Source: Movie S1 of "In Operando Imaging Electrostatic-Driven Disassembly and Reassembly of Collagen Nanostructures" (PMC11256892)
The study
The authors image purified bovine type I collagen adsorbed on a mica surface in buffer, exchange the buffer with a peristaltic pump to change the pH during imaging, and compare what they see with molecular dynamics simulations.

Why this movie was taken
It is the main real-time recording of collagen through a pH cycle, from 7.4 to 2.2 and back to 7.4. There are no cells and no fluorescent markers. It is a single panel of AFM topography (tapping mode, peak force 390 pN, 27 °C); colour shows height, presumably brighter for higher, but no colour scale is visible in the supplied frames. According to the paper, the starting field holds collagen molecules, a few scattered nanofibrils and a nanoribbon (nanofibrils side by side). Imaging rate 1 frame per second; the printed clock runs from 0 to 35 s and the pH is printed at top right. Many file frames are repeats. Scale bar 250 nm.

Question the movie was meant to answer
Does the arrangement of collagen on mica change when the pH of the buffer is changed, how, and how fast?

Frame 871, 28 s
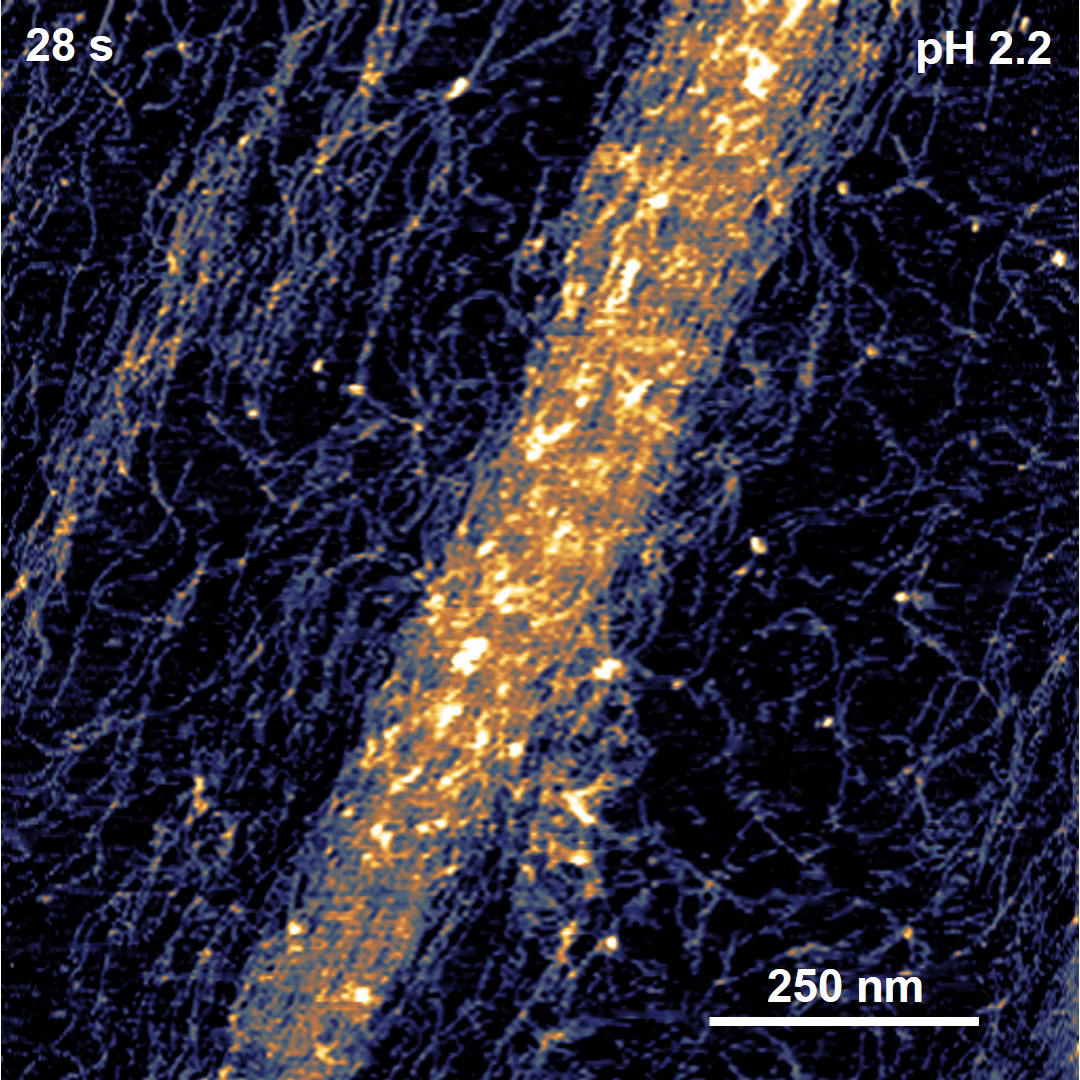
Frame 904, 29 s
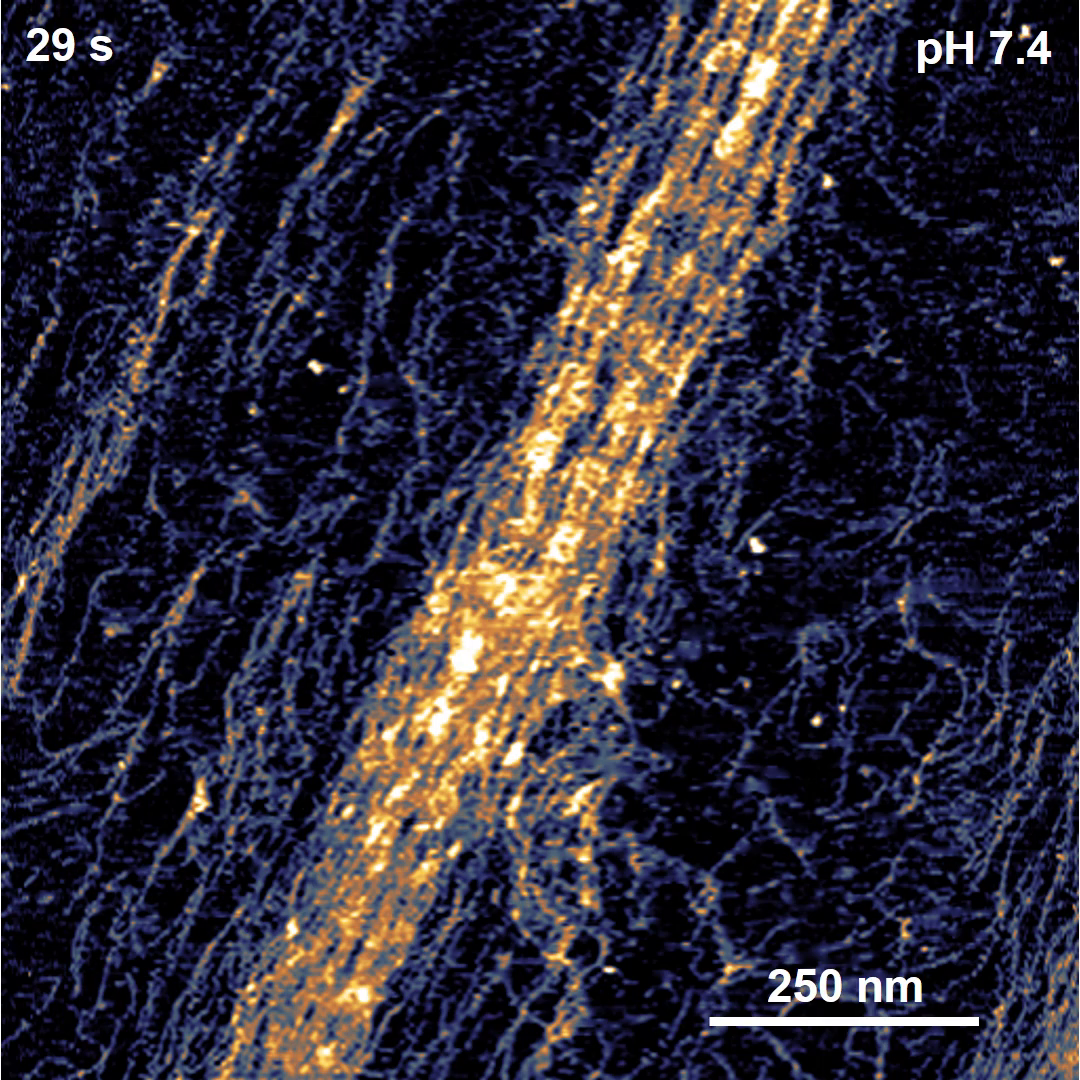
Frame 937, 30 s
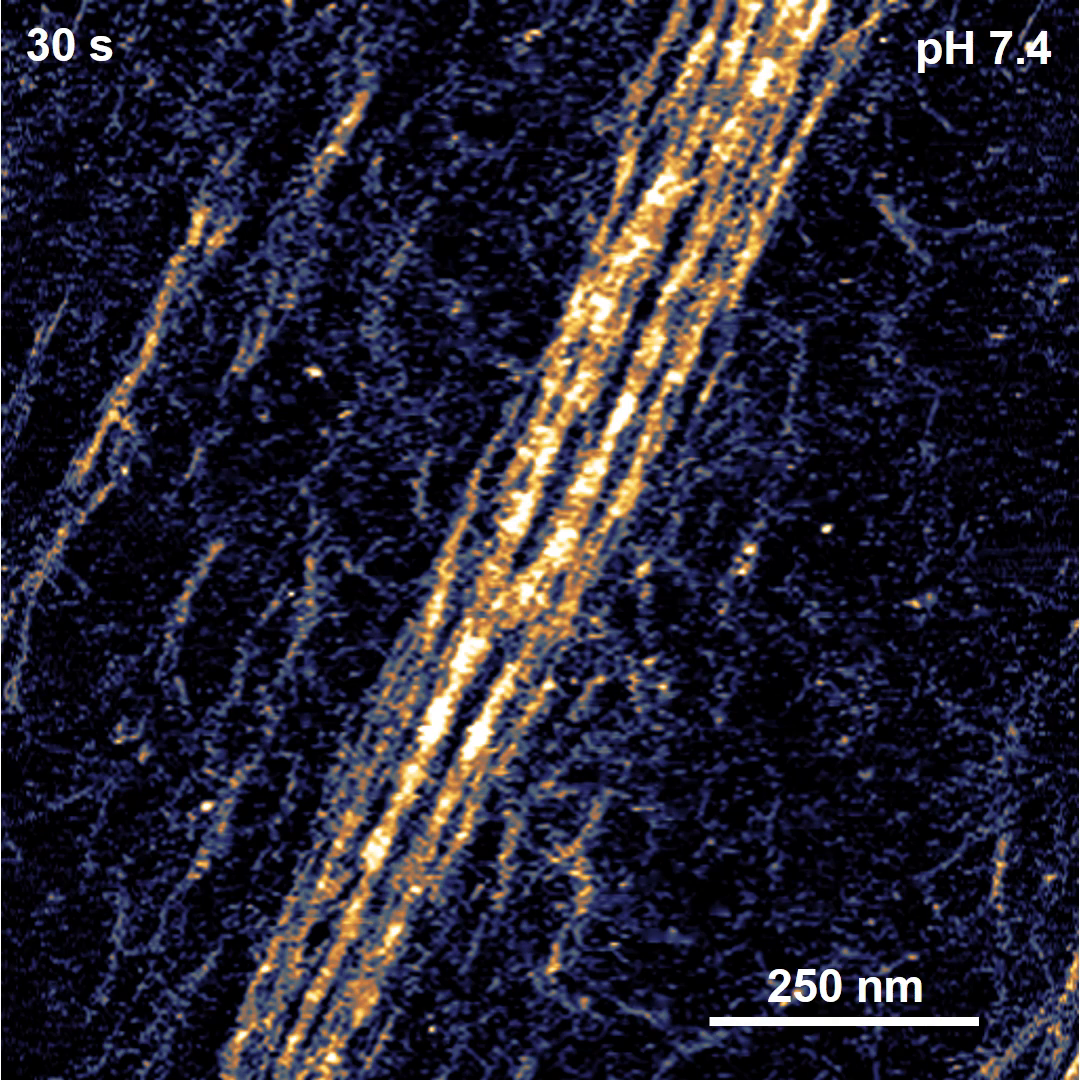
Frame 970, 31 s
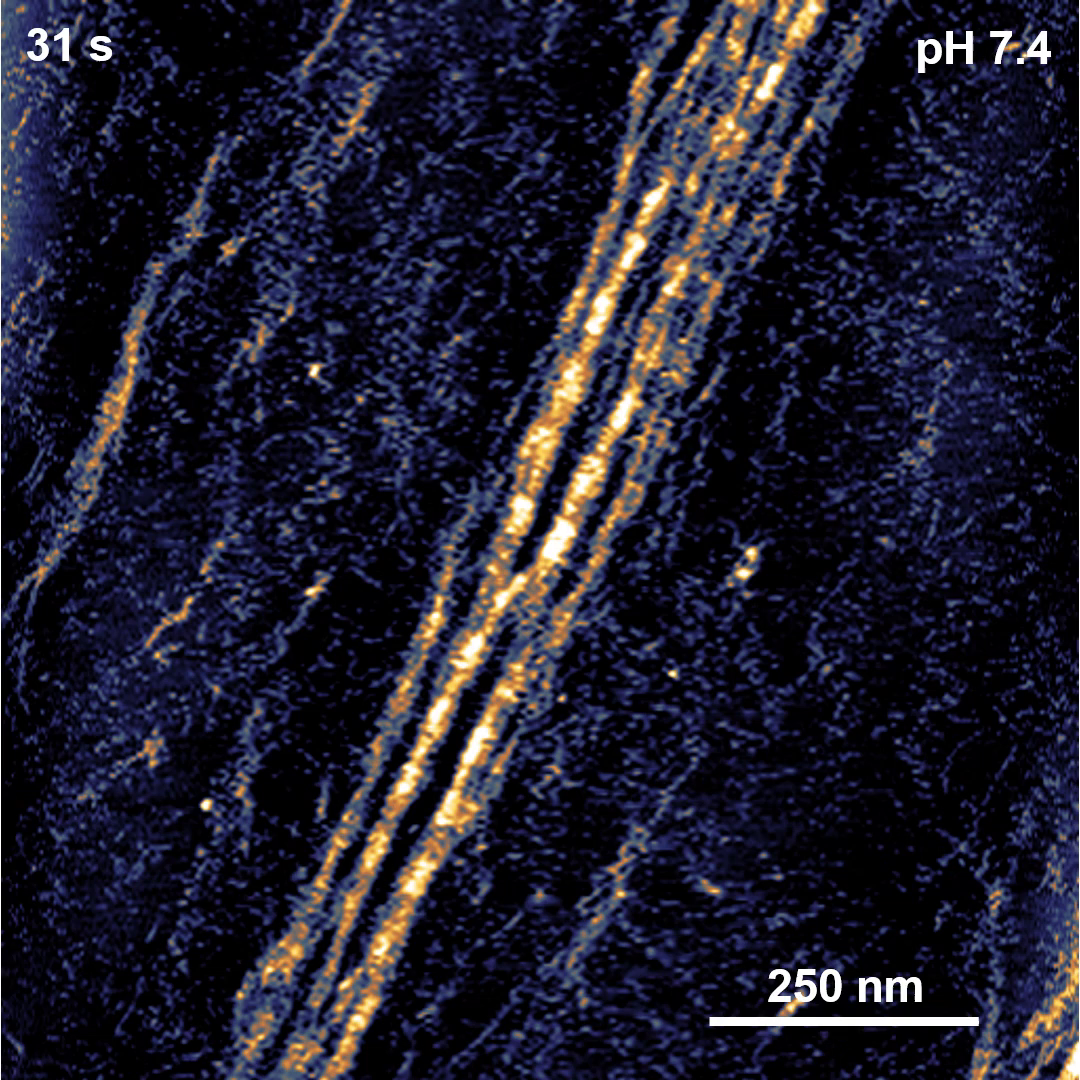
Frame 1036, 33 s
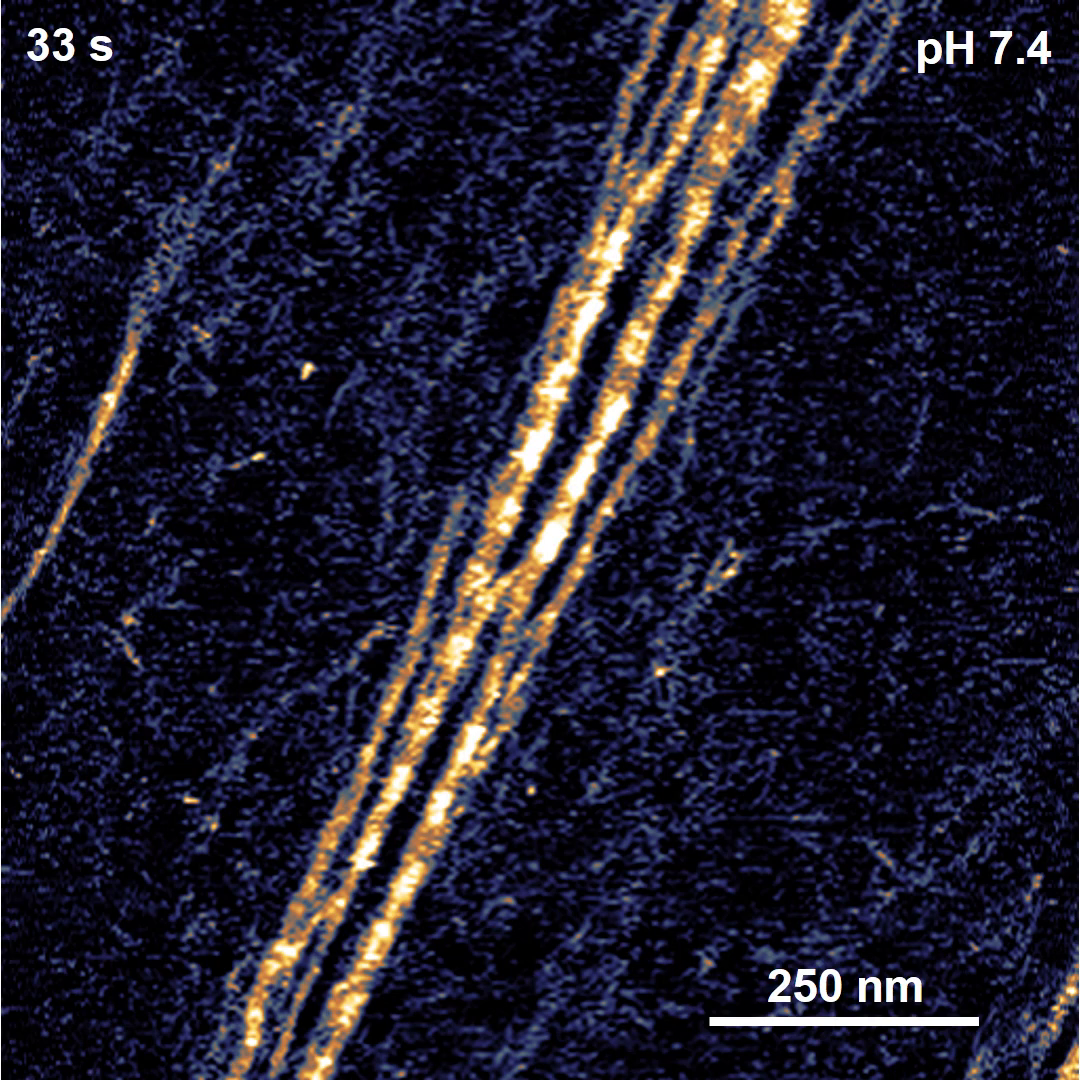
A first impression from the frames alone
Regrouping passes through many thin strands that coarsen into fewer thick nanofibrils, not a reversal of loosening. Seen: the first neutral scans (29-30 s) show about five or six narrow, separated strands in the upper ribbon. By 31 s some are a low mesh, and by 33 s two thick nanofibrils and a thinner outer strand dominate. During loosening (6-8 s) no comparable set of thin strands appears; gaps simply fill in and tall segments break up. Inference: assembly may be stepwise, with fine bundles forming within a second and then zipping together over several seconds, so the forward and return paths differ. The thin strands could be a microfibril-like intermediate.

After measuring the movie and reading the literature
Collagen ribbon regroups through a brief extra-strand stage
In one filmed pH cycle, a loosened collagen ribbon returned to neutral pH first showed about one more strand per cross-section than it started with, and then settled to its original number over roughly four seconds, a stage not seen while it loosened.

What could not be tested comes first: there is one ribbon, one cycle, one scan per second and only false-colour heights. Strands cannot be followed individually, and the replicate exists only as a printed figure.

Type I collagen lies on mica as a ribbon of three to four side-by-side strands. In acid the molecules repel and the gaps between strands close. On return to neutral pH the ribbon re-forms, which the source paper describes as recovery of the original structure within 1-2 s. Is the way back the reverse of the way out?

At this sampling, it is not. I straightened the ribbon and counted strands in 16 segments per scan. Before acid the count is stable at 3.4-3.7. Loosening lowers it, to 3.25, 2.69 and 2.50 at 6-8 s; in the 6 and 7 s scans no segment of 16 exceeds its pre-acid maximum. On return it jumps from 2.38 to 4.50 in one scan, then falls to about 3.5 by 34-35 s. The 29-30 s count is above the end state in 13 of 16 segments and above the starting mean in 14. Meanwhile the ribbon narrows and upper-half strands widen from 16 to 23 nm.

Limits: the excess is about one strand. It holds at 30 s for every counting setting but at 29 s fails under the strictest ones, and permissive settings find ridges already in the acid sheet. With every third segment the test weakens to p=0.06.

The first reader's observation stands, although the lower half overshoots too. The 'zipping' interpretation stands only in part. Of 20 strands that vanish between 30 and 35 s, 13 were outside the final strands and 7 between them. Loss or collapse of side strands is therefore as likely a main route as merging, despite clear inner cases. A microfibril-like intermediate of set width is not supported. Part of the asymmetry may be geometric.

By eye, the replicate in SI Figure S2 shows a similar order: fine strands at 48 s, several at 49-51 s, mainly two ribbons by 52-54 s, and loosening by gap filling. The source prints these frames but neither describes nor plots the stage; its simulations show end states only.

Merging of collagen strands on mica was already filmed by the same group during slow growth. What is left is a modest path difference in a pH return: a new case of a known kind.

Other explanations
1. Outer side strands detach, fade or are swept off, with little merging. For: 13 of 20 vanished peaks are outer; signal falls at 30-31 s. Against: 7 of 20 are inner, the mean tallest peak rises from 0.65 to 0.80 (29 to 35 s) and signal recovers after 32 s. About 40% as the main route, equal to merging.
2. Strands already exist in the acid sheet and are revealed as material between them leaves. For: permissive counts find ridges at 28 s; profiles at 28 and 29 s correlate 0.72-0.97. Against: does not explain the later fall. Likely contributes to the first second (50%); whole account 15%.
3. Artefact of flattening, noise, feedback or colour scale. For: background level and noise fall at 31-32 s. Against: counts scale to each profile, placebo is flat. About 8%.
4. Loosening has the same stage, unseen at 1 s sampling. For: sampling is slow, and this cannot be tested here. Against: half-loosened scans (6 s here, 5 s in Fig S2) show gaps filling, not extra strands. About 12%.
5. Asymmetry is partly geometric: filling ready gaps differs from opening gaps in a sheet. Not excluded; compatible with the best explanation.

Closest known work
Nearest opened: PMC8477367 (same group, 2021; same collagen, mica and neutral 300 mM KCl buffer). It films collagen microfibrils and microribbons meeting by thermal fluctuation, merging and aligning their D-bands over tens of seconds to minutes. Same: lateral merging of thinner strands into ribbons. Left as new: a strand-number overshoot within a second or two of a pH return on an already adsorbed ribbon, and the comparison with loosening.
PMC11256892 (source, opened): prints the frames, not the reading.
PMC7681980, PMC12746377, PMC2577133 (openings only): general collagen assembly, nothing on this in the openings.

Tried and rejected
Could not be run: repeat cycles as movies, sub-second scans, raw heights, following single strands, a measured count in Fig S2. Came out against: vanished peaks are mainly outer (13 of 20), so merging as the main route was lowered; thinning to every third segment gives p=0.06; the 134 nm window and the strictest settings show no excess at 29 s; no preferred strand width. Low-prominence counting was dropped because it counts texture in the acid sheet (7-9 peaks). Mass balance is unreliable because of saturation and flattening. Slow-scan timing was not used; direction is not stated. In the first pass scan 7 was sampled one scan late; corrected from a check. Ten literature searches found no report of this path.

